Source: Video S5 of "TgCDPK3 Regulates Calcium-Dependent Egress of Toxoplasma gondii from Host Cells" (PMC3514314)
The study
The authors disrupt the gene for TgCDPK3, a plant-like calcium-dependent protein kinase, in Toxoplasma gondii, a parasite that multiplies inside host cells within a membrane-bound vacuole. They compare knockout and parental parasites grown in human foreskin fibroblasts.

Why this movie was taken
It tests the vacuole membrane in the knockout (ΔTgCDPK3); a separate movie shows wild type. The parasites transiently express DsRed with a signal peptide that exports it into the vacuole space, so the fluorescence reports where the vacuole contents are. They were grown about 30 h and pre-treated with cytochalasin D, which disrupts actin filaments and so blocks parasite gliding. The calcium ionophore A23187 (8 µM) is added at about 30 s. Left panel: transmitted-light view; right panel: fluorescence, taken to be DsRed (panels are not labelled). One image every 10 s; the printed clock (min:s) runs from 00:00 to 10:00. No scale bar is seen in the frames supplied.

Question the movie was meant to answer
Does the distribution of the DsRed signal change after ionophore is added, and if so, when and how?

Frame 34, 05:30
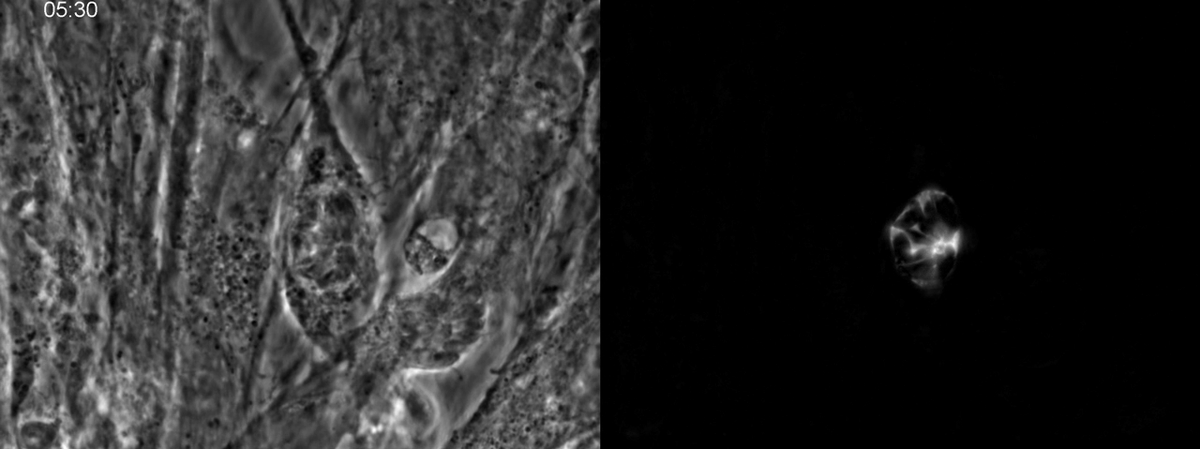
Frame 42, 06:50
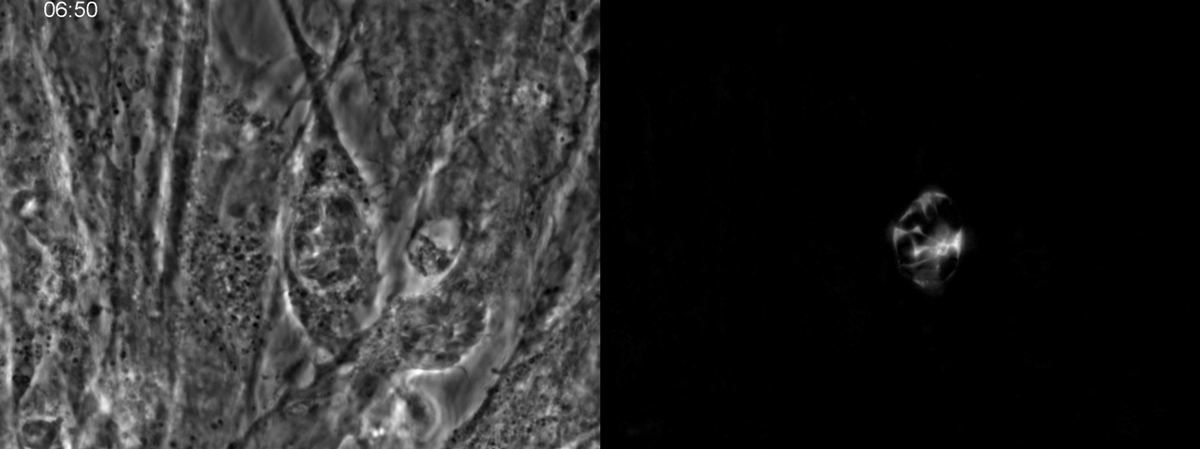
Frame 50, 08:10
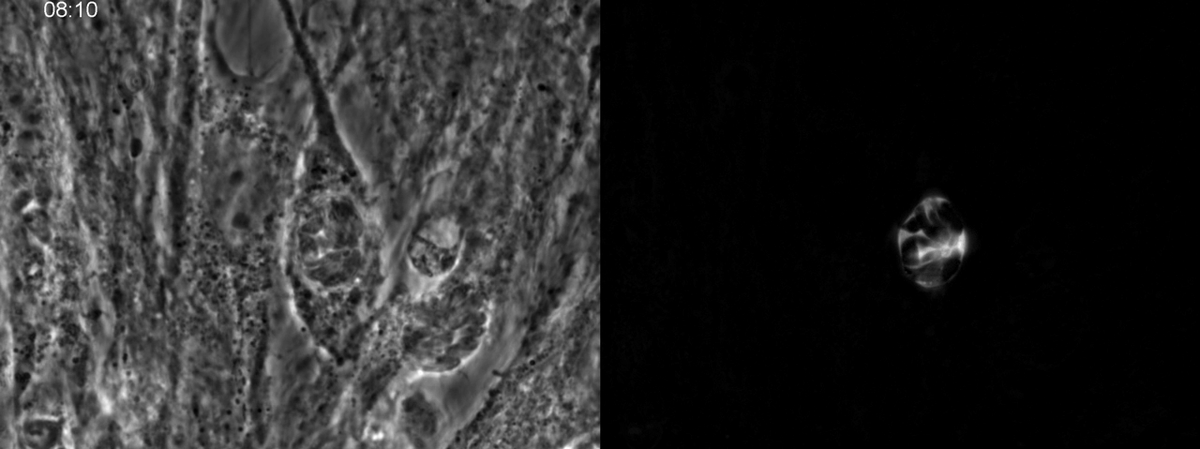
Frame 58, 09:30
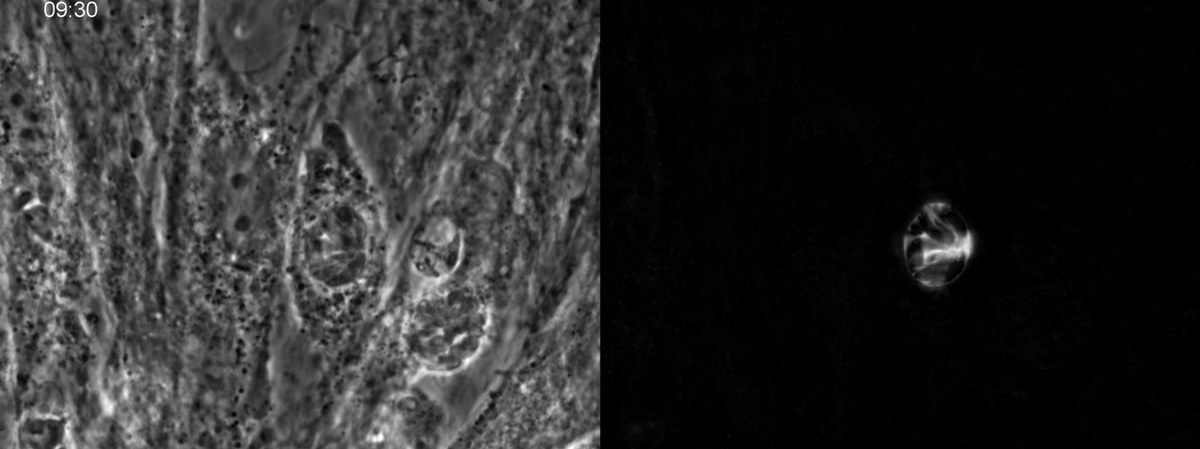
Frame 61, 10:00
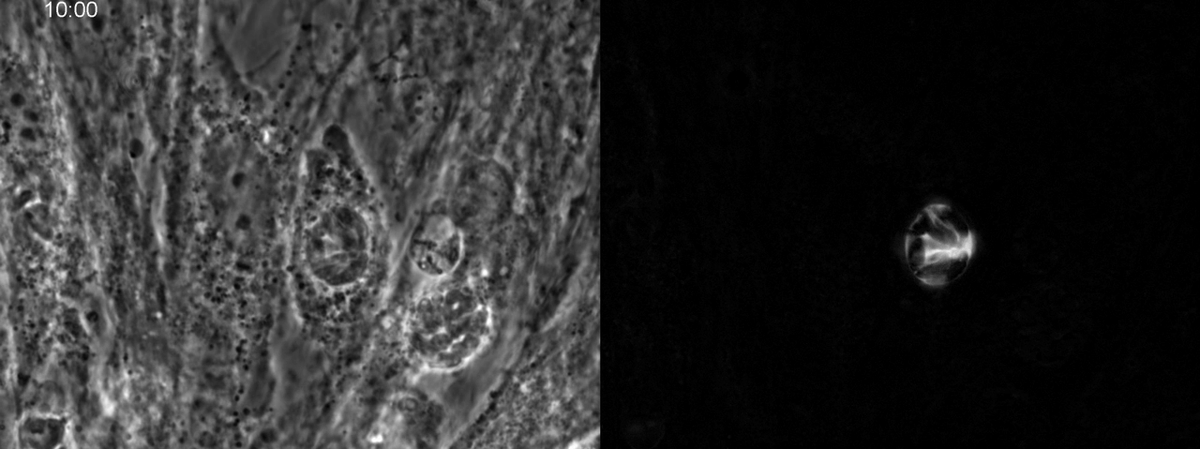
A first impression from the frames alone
Neighbouring knockout vacuole opens fluid-like gaps late while the reporter vacuole stays sealed. Seen: from about 07:20 the tightly packed unlabelled parasites lose their radial packing. Bright gaps and a bright rim open between them, the vacuole outline rounds, and by 10:00 the parasites look like separate dark bodies. The DsRed vacuole in the same field shows no comparable gaps and keeps its signal. Known: in the notes' wild-type comparison, similar gaps opened after the reporter leaked. Inference: knockout vacuoles may respond at different times, with this one permeabilising or taking up fluid about 7 min after ionophore. Fluid entry through pores too small for DsRed, or a failing host cell, are alternatives. A single-vacuole readout would miss this.

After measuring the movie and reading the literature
Neighbouring mutant vacuole loosens late after ionophore
In one movie, one unlabelled group of Toxoplasma mutants beside the monitored vacuole loosens and bright spaces open between the parasites some eight to ten minutes into the recording, but no test shows whether this vacuole leaked, and delayed responses of this mutant were already known.

Whether the neighbouring vacuole leaked cannot be tested here: it carries no tracer, there is no impermeant dye and no z-stack. The one check available, other knockout movies, came out against a general effect: 0 of 2 show a whole vacuole loosening by ten minutes, although cytochalasin is not stated for either.

What is seen is narrower. Of two vacuoles measured, one, the unlabelled rosette, changes late: parasites lose radial packing, bright spaces and a rim appear, and by 10:00 they look like separate dark bodies. Bright pixels rise from 2-3% to 11.9% while three control patches stay roughly level. Against this, a second measure, band-pass bright area, ends no higher than in early frames, and the whole field refocuses near 07:20-07:40. Only the rise after about 08:20 is reasonably clean.

Two parts of the original statement need correcting. The reporter vacuole does contain bright gaps; they do not grow. Nor can it be said to keep its signal, because the fluorescence panel appears rescaled in every frame: its peak stays constant while background noise rises about tenfold. What is seen is that DsRed remains confined, without the host-cell halo of the wild type. Neither vacuole swells; both become smaller, and the reporter's host cell contracts.

The single wild-type DsRed movie offers a look-alike: gaps open widely during and after the leak, reaching about 43% bright area, much more than here. Late activation or permeabilisation of the rosette is therefore the leading reading, at somewhat under even odds. Host-cell contraction or deterioration is close behind, and focus remains possible.

The source paper concludes that the knockout could not permeabilise its vacuole, using this movie's labelled vacuole and, separately, GRA1 staining. It also says knockouts occasionally began gliding 5-10 min after ionophore, without data. The rosette lies uncommented in Figure 4A; the panel printed 10:00 looks by eye like movie time 08:00-08:20, since the host process that has retracted by 10:00 is still long there. Files S1 and S2 appear exchanged. Other papers describe the CDPK3 defect as a delay.

What is left as new is small: one vacuole that loosens late with gliding blocked, cause untested. It cautions against reading 'cannot permeabilise' from one labelled vacuole over ten minutes. A stable secreted reporter in every vacuole, imaged in depth beyond ten minutes, would settle it.

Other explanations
1) Host-cell contraction or deterioration after about 10 min of cytD plus ionophore, around an intact vacuole (about 35%). For: the reporter host cell retracts its long process at f51-61; both vacuoles shrink; granules become conspicuous. Against: the reporter vacuole, in a contracting cell, opens no growing gaps. Host failure could lower potassium and trigger the parasites, so it may lie upstream of the best explanation. Untested: no host-integrity dye.
2) Focus or z change exposing pre-existing gaps (about 15%). For: refocus at f45-47; bright spaces in f1-12. Against: rise for ten frames after the shift with level controls. Untested: no z-stack.
3) Water or small-solute entry through pores too small for DsRed (about 5%). No swelling; untested.
Side note: faint red texture in the rosette rises relative to a ring (0.80 at f45, 1.93 at f61). With frame-wise gain, clipping and autofluorescence elsewhere it says nothing firm about DsRed; its correlation with phase (0.10 at f61) is no higher than in control patches (up to 0.32).

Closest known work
Nearest: PMC3514314 (source, opened): same strain and drug; reports delayed gliding at 5-10 min in some knockouts. Left as new: only that one unlabelled vacuole visibly loosens at about 8-10 min with gliding blocked, cause untested. PMC3510250 (opened, passages): TgCDPK3 mutants are delayed in ionophore egress, 14.8% of MBE1.1 vacuoles lysed at 2 min, so vacuoles differ; cites earlier work on delayed host-membrane permeabilisation; no single-vacuole phase gaps in the passages read. PMC9624417 (opened, passages): egress still occurs in CDPK3-depleted parasites at a delayed pace; population data. PMC4636360 (opened, passages): delayed initiation of motility via MyoA phosphorylation. Kafsack et al. (TgPLP1) known only through the source paper; not opened.

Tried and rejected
Absolute DsRed over time: rejected, panel appears rescaled frame by frame. Faint red in the rosette as leaked reporter: uninterpretable. Band-pass bright area as gap measure: fails to distinguish late from early frames. Gaps as pure noise: rejected by level control patches. Swelling: not seen. First reporter crop misplaced, redone with the correct 600-px panel offset. S4 gap onset timing: rejected, ROI re-centred by hand.

